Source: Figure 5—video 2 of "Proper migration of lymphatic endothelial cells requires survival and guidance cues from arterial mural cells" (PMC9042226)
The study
The authors film lymphatic endothelial cells (LECs) in living zebrafish embryos and use cell ablation, inhibitors and transgenes to test what mural cells, chemokine signalling and Vegfc-Vegfr3 signalling do in their migration.

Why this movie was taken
It is the soluble-Flt4 condition of a three-movie set; the others are the same line without heat shock, and heat shock plus the Cxcr4 inhibitor AMD3100. The embryo carries a heat-shock-inducible soluble Flt4 (Vegfr3), which traps Vegfc; it was heat-shocked (37°C, 1 h) and kept in E3 water. Confocal time-lapse of the trunk, one panel. Magenta is presumably the arterial reporter flt1 (named GFP or YFP in different places), and grey/white lyve1b:DsRed2 (lymphatics and veins); the colours are inferred from the paper's other figures. The caption says from 60 hours post fertilization, the text says imaging began at 62. Printed clock 00:00:00 to 12:14:02 (read as h:min:s). Scale bar 50 µm.

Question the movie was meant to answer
How do LECs behave in the trunk when Vegfc is trapped by soluble Flt4?

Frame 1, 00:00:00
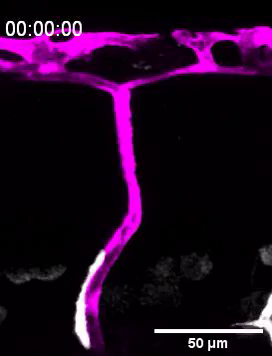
Lymphatic endothelial cells (LECs) in the zebrafish trunk colonise tissue by crawling along arteries, and this movie asks whether they can do so without free Vegfc. From other work, their precursors leave the posterior cardinal vein in response to Vegfc-Vegfr3 signalling and gather at the horizontal myoseptum. They then spread dorsally and ventrally along arterial intersegmental vessels, with Cxcl12-Cxcr4 signalling and arterial substrates guiding them, to build the intersegmental, dorsal and thoracic lymphatics [PMC11457512, PMC6397306]. Because soluble Flt4 is induced by heat shock only at this late stage, it should trap Vegfc after the LECs have emerged, testing the later migration rather than the original sprouting.

The arterial route is already complete: the flt1 reporter marks an intersegmental artery that runs up the trunk and forks into the dorsal longitudinal anastomotic vessel. One lyve1b-positive cell, presumably an LEC, lies pressed along the artery's ventral part, stretched over about 45 µm with smooth edges and no obvious long protrusions. The artery dorsal to it carries no LEC. A second lyve1b-positive cell at the frame edge extends a thin process toward this artery, though that process could have formed before the Vegfc trap was induced. A single frame cannot show whether either cell is moving, or whether Vegfc is effectively trapped.

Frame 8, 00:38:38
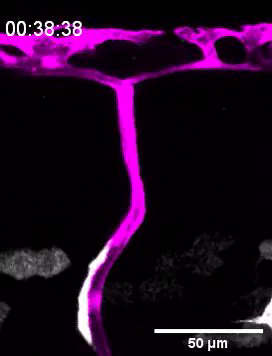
The LEC holds its place on the artery over these 39 minutes, with little or no net migration. The whole trunk has shifted slightly, from growth or drift, and carries the vessel and cells together. Measured against the artery's bend, the LEC's dorsal tip is at most about 2 µm further along, while its ventral end has kept its position. The cell remains a single smooth strip along the vessel wall, so adhesion to the artery appears intact. The neighbouring lyve1b-positive cell likewise keeps its thin process without lengthening it.

This fits LECs that can hold on to the arterial track but lack the Vegfc-Vegfr3 drive to advance, though the interval is too short to distinguish that from an ordinary pause. The arterial route itself is unchanged, so loss of the track does not explain the stillness. The rounded, weakly fluorescent bodies nearby are probably pigment or skin cells coming into focus rather than new LECs.

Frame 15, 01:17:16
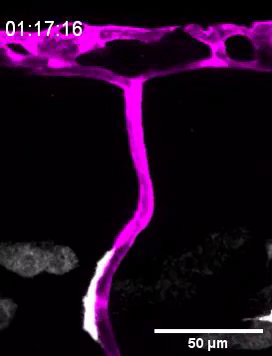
The LEC still makes no dorsal progress, and its leading end has drawn back slightly. Measured against the artery's bend, which has drifted with the trunk, its dorsal tip lies about 3-4 µm further ventral, more than cancelling the small advance noted earlier. Its ventral end has barely moved, so the cell is a little shorter and thicker, and its outer edge is now faintly uneven with small bumps. This suggests the LEC can still remodel its shape and remains attached to the artery, but does not sustain a protrusion that would pull it dorsally.

That fits a weak Vegfc-Vegfr3 drive, although ordinary back-and-forth probing could look the same at this sampling. The neighbouring cell's thin process has shifted with the tissue without clear elongation.

The intersegmental artery keeps its calibre. Above it, a gap in the flt1-positive dorsal vessel network now looks almost bridged, perhaps by endothelial remodelling or a small focus change, so arterial cells do not appear broadly impaired.

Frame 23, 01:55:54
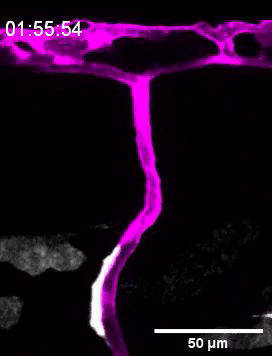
The LEC is still stalled on the ventral part of the artery, nearly two hours into the recording. The trunk has drifted again by about 4 µm, and once that is subtracted the LEC's dorsal tip sits where it did before, within about 1 µm. The slight withdrawal noted earlier has therefore not become a steady retreat. The small bumps on its outer edge have smoothed out, and its ventral end tapers into a faint, short tail perhaps 1-2 µm further along the vessel. The cell is probably still adjusting its edges and adhesions without polarising into a dorsal leading front, as expected if Vegfc is scarce, though a long pause remains possible.

Arterial endothelium continues to remodel: the gap in the dorsal flt1-positive network is now spanned by a continuous thin strand, favouring real bridging, although a focus change could contribute. The neighbouring cell's process shows no clear growth, and drift is carrying that cell out of view.

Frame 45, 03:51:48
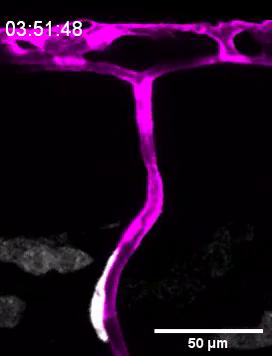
The LEC still gains no dorsal ground almost four hours in, so a brief pause is becoming a less likely explanation. Its dorsal tip is thinner and about 2-3 µm further ventral along the artery. Cytoplasm has gathered toward the ventral half, which is broader and now fills the place where the faint tail lay. This looks like slow redistribution within an attached cell, perhaps a slight ventral bias, rather than true travel. It fits poor Vegfc-Vegfr3 drive, though this movie alone cannot prove the cause. The neighbouring lyve1b-positive cell loses reach too: its process fades to a thin thread by about 3 h 13 min and is then lost over some 7 µm by 3 h 52 min, although the tissue hardly drifts, leaving a bright stub at the frame edge. It has probably retracted, unless the thread left the focal range.

The arterial endothelium is more active. Midway up the intersegmental artery, the vessel narrowed slightly by about 3 h 13 min. By 3 h 52 min, strong flt1 reporter signal stops at a sharp border above a dim segment. Near the LEC, another bright-dim border lies roughly 5 µm further ventral. Arterial cells with unequal reporter levels are probably sliding past one another, so the arterial track remains continuous but is not static.

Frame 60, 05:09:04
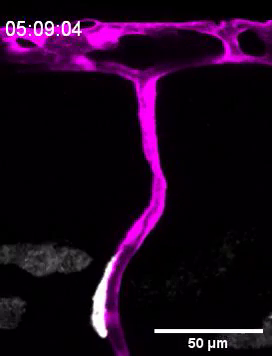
The LEC is contracting and re-extending in place rather than migrating. By about 4 h 30 min both ends have drawn in, the dorsal tip by roughly 7 µm and the ventral end by about 4 µm, so the cell shortens from about 43 to 31 µm. By 5 h 09 min both ends have partly re-extended, to about 38 µm, with the dorsal tip some 2 µm short of its earlier position. Its actomyosin and protrusion machinery therefore probably works, but neither end wins, as expected if Vegfc drive is weak. The ventral bias suggested earlier is not supported.

In the artery, strong flt1 reporter signal has filled the dim middle segment by 4 h 30 min and persists, while dimming slightly on one side of the dorsal fork. A bright arterial cell has probably spread or shifted ventrally over its neighbour. A bright patch in the dorsal vessel has also moved several micrometres toward the fork, so arterial cells remain mobile while the LEC gains no ground.

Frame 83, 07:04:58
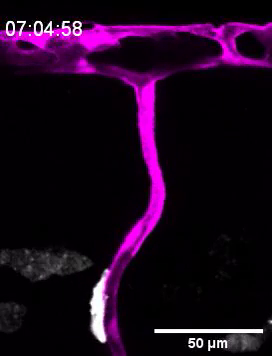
The LEC goes through a second round of extension and contraction without advancing, so its motility looks active but unproductive. After subtracting tissue drift, its ventral end first lengthens by about 2 µm by 5 h 48 min and tapers by 6 h 26 min. The dorsal end is already giving way at 6 h 26 min: its main cytoplasm has drawn back about 6 µm, leaving a faint thread along the artery where the tip had been, probably a retraction fibre still attached. By 7 h 05 min the thread has gone and the ventral gain is largely lost, leaving a blunt cell about 33 µm long, compared with 39 µm at 5 h 48 min.

Its outer edge has changed from smooth to scalloped, with a small bump on the artery-facing side. These are probably short ruffles or blebs as the cortex contracts, none becoming a leading protrusion. Low Vegfc-Vegfr3 signalling could explain this, but declining cell health or light stress could too.

The intersegmental artery remains continuous, but a band of stronger flt1 reporter beside the LEC's ventral half shifts about 4-5 µm further ventral, so the dim segment above it lengthens. An arterial cell is probably sliding down the wall, opposite to the route an LEC should take. The bright dorsal patch now moves only with the tissue, while the adjacent avascular gap narrows to a point, suggesting slow arterial remodelling.

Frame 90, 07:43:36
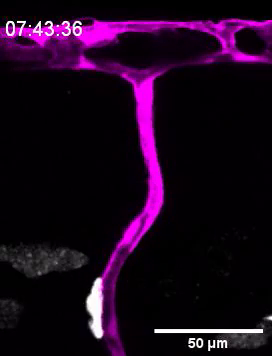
The LEC's dorsal end collapses further, so the cell is losing reach along the artery rather than climbing it. After subtracting tissue drift, its dorsal tip withdraws about 5-6 µm in this 39-minute step while its ventral end stays fixed, leaving it about 28 µm long, the shortest so far against roughly 45 µm at the start. Because only one end moves, the cell is probably releasing dorsal adhesions and contracting toward a firmer ventral anchor, which is shortening, not ventral travel. Its cytoplasm now bulges away from the vessel in two lobes separated by a shallow notch, and the fine scalloping and artery-side bump have gone.

This fits too little Vegfc-Vegfr3 drive to stabilise a leading edge. Rounding up from failing health remains possible, although the outline is intact with no fragmentation. Re-extension would favour reversible contraction.

The artery beside it stays continuous, and its bright-dim reporter border moves only with the tissue, so arterial rearrangement does not explain the withdrawal.

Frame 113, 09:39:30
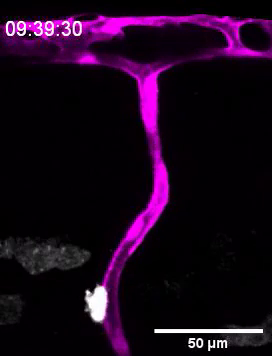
The LEC is rounding up on the artery: its lengthwise contraction now draws in both ends, so it loses ground in each direction instead of migrating. It pauses at about 8 h 22 min, with both ends within about 1 µm of where they were and a thinned patch opening in the dorsal end. By 9 h 01 min that end has collapsed and the cell is about 23 µm long, with a thin dorsal remnant and a spike pointing away from the vessel. Now it is a compact body of about 17 µm with a jagged outer edge. After subtracting drift, each end has moved inward about 5-6 µm, so the firm ventral anchor proposed earlier did not last.

Its side spikes are probably retraction fibres or blebs. Weak Vegfc-Vegfr3 survival signalling, phototoxicity or early death now seem likelier than simple stalling, though the cell has not fragmented; rounding before division is also possible.

Dorsally, the artery shows a narrow, dim segment about 15 µm long by 9 h 40 min, close to where it dimmed at 3 h 52 min, probably where strongly flt1-positive cells have drawn apart or the vessel has constricted. Near the LEC, the stronger reporter signal has meanwhile spread ventrally beyond the cell. The artery remains continuous.

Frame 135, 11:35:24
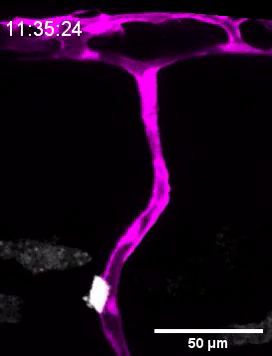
The LEC stops contracting and shifts a short way dorsally, so the early death suggested earlier now looks less likely. Tissue next to it has hardly drifted, yet the whole cell sits about 4 µm further up the artery at an unchanged length of about 17 µm. Its dorsal tip leads by 10 h 18 min, the ventral end has followed by 10 h 57 min, and progress then almost stops. This brief inchworm-like step implies working protrusion, adhesion and contraction, but recovers little of the lost reach, consistent with residual guidance despite scarce Vegfc. The cell becomes angular, and its spikes reduce to a small outer cluster. It has not divided, which weakens pre-mitotic rounding.

The artery rearranges faster: a strongly flt1-positive streak appears beside the LEC by 10 h 57 min and a compact patch by 11 h 35 min, probably an arterial cell moving dorsally from below. The dim dorsal segment has regained part of its reporter signal but stays as narrow as before, about 6 µm across, so strongly labelled endothelium may be spreading back over it without the vessel having widened.

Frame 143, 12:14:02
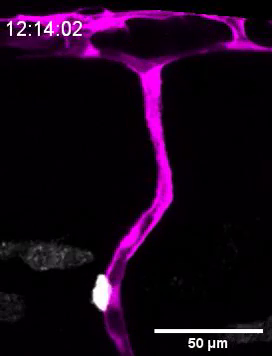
The LEC ends the recording stalled: its short dorsal step has not continued, and over this last interval it moves only with the trunk. It stays about 17 µm long and pressed to the artery, but its outer spikes have gone and its angular outline has become a smooth oval. The cell has probably resorbed its retraction fibres or blebs and settled into a compact, weakly polarised state; no fragments are visible, so death is still not shown.

The artery keeps rearranging. The strongly flt1-positive patch beside the LEC spreads and shifts about 3-4 µm dorsally, shortening the dim segment above it, which supports an arterial cell moving up the vessel.

Over 12 hours, then, this LEC had an intact arterial track but shortened and left the dorsal artery uncolonised. That fits a need for Vegfc-Vegfr3 signalling in extension and migration, but one cell cannot exclude heat-shock, light or health effects; the non-heat-shocked embryo is the key comparison.

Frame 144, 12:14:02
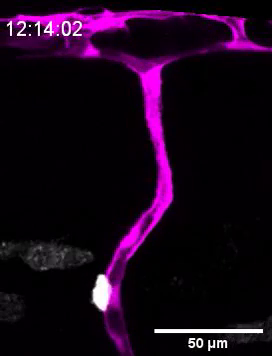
The LEC and artery show no change here, because the clock still reads 12:14:02 and this is the same moment held at the end of the recording. No biological time has passed, so the cell's stillness adds no evidence that it has stalled or settled, and the last note's reading rests on the single 39-minute interval before it.

The final state stands: the LEC is a compact, unfragmented oval of about 17 µm against the ventral artery, and no lyve1b-positive cell occupies the continuous arterial track dorsal to it. That is the outcome expected if trapping Vegfc removes the drive to extend and migrate, but whether this cell could later recover, divide or die is beyond what the movie shows.

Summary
Lymphatic endothelial cells (LECs) normally spread through the zebrafish trunk along arterial intersegmental vessels. Other work links this to Vegfc-Vegfr3 signalling and to Cxcl12-Cxcr4 signalling [PMC11457512]. Here soluble Flt4 should trap Vegfc, though the movie does not measure trapping. At 00:00 one lyve1b-positive cell, presumably an LEC, lies stretched about 45 µm along the ventral artery. It makes no sustained dorsal progress by 03:52, contracts to about 31 µm by 04:30, re-extends to about 38 µm by 05:09, and loses its dorsal end again from 06:26, reaching about 33 µm with a scalloped edge at 07:05. It then collapses to a spiky body of about 17 µm by 09:40. A dorsal step of about 4 µm follows, complete by about 11:00, and the cell ends at 12:14 as a smooth, compact oval. It stays against the artery without dividing or fragmenting. The artery remains continuous while its flt1-reporter pattern shifts, so a missing track does not explain the failure.

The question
With soluble Flt4 induced, the LEC does not migrate dorsally: it stays beside the artery, loses its elongated shape and leaves the dorsal artery uncolonised. In the companion embryo without heat shock, an LEC sends out long protrusions and its front climbs about 80 µm, nearly to the dorsal vessel, by 07:24, so stalling is not simply what this stage or imaging produces. The movie answers the descriptive question clearly for this one cell (compare 00:00:00, 07:04:58, 09:39:30 and 12:14:02), but only partly for trunk LECs in general: of the neighbouring cell only a process is in view for most of the time, and it appears to retract by 03:52. Other work supports the interpretation, since an inhibitor of Vegfc-Vegfr3-Erk signalling given after sprouting leaves LECs stalled at the horizontal myoseptum [PMC8308560]. It cannot show that Vegfc loss is the cause here. Heat shock or failing health could also round the cell up. A heat-shocked embryo lacking the transgene, and more cells, are needed.

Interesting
1. The LEC shortens by more than half, and its visible area falls from about 175 to 100 µm², yet it stays against the artery and later makes a small step. Vegfc may support extension more than attachment. In the companion embryo with heat shock plus the Cxcr4 inhibitor, the arterial LEC also shortens, then collapses by about 07:26 and is in pieces by 08:40 while still beside the artery, so Cxcr4 may matter more for survival than for holding on. Shortening is certain, the mechanism speculative. Image LEC actin, adhesions and a death reporter in both conditions.

2. Bright-dim flt1-reporter borders move along the artery: a band beside the LEC shifts about 15 µm ventrally by 07:44, and a bright patch moves dorsally past the LEC from about 11:00. Arterial cells may be migrating within the wall in both directions; only moderately sure, because reporter level or focus could change and one study found such migration in venous but not arterial intersegmental vessels [PMC6294260]. Track mosaic-labelled arterial nuclei and junctions, with and without soluble Flt4, and record flow direction.

3. A gap in the dorsal vessel network is bridged by 01:56. An arterial segment dims at 03:52 and again, with narrowing, near 09:40; it regains signal later but stays narrow. These could reflect anastomosis and a recurring junction or constriction site; confidence is low to moderate. Image junctions, lumen dye and blood flow in thicker z-stacks.

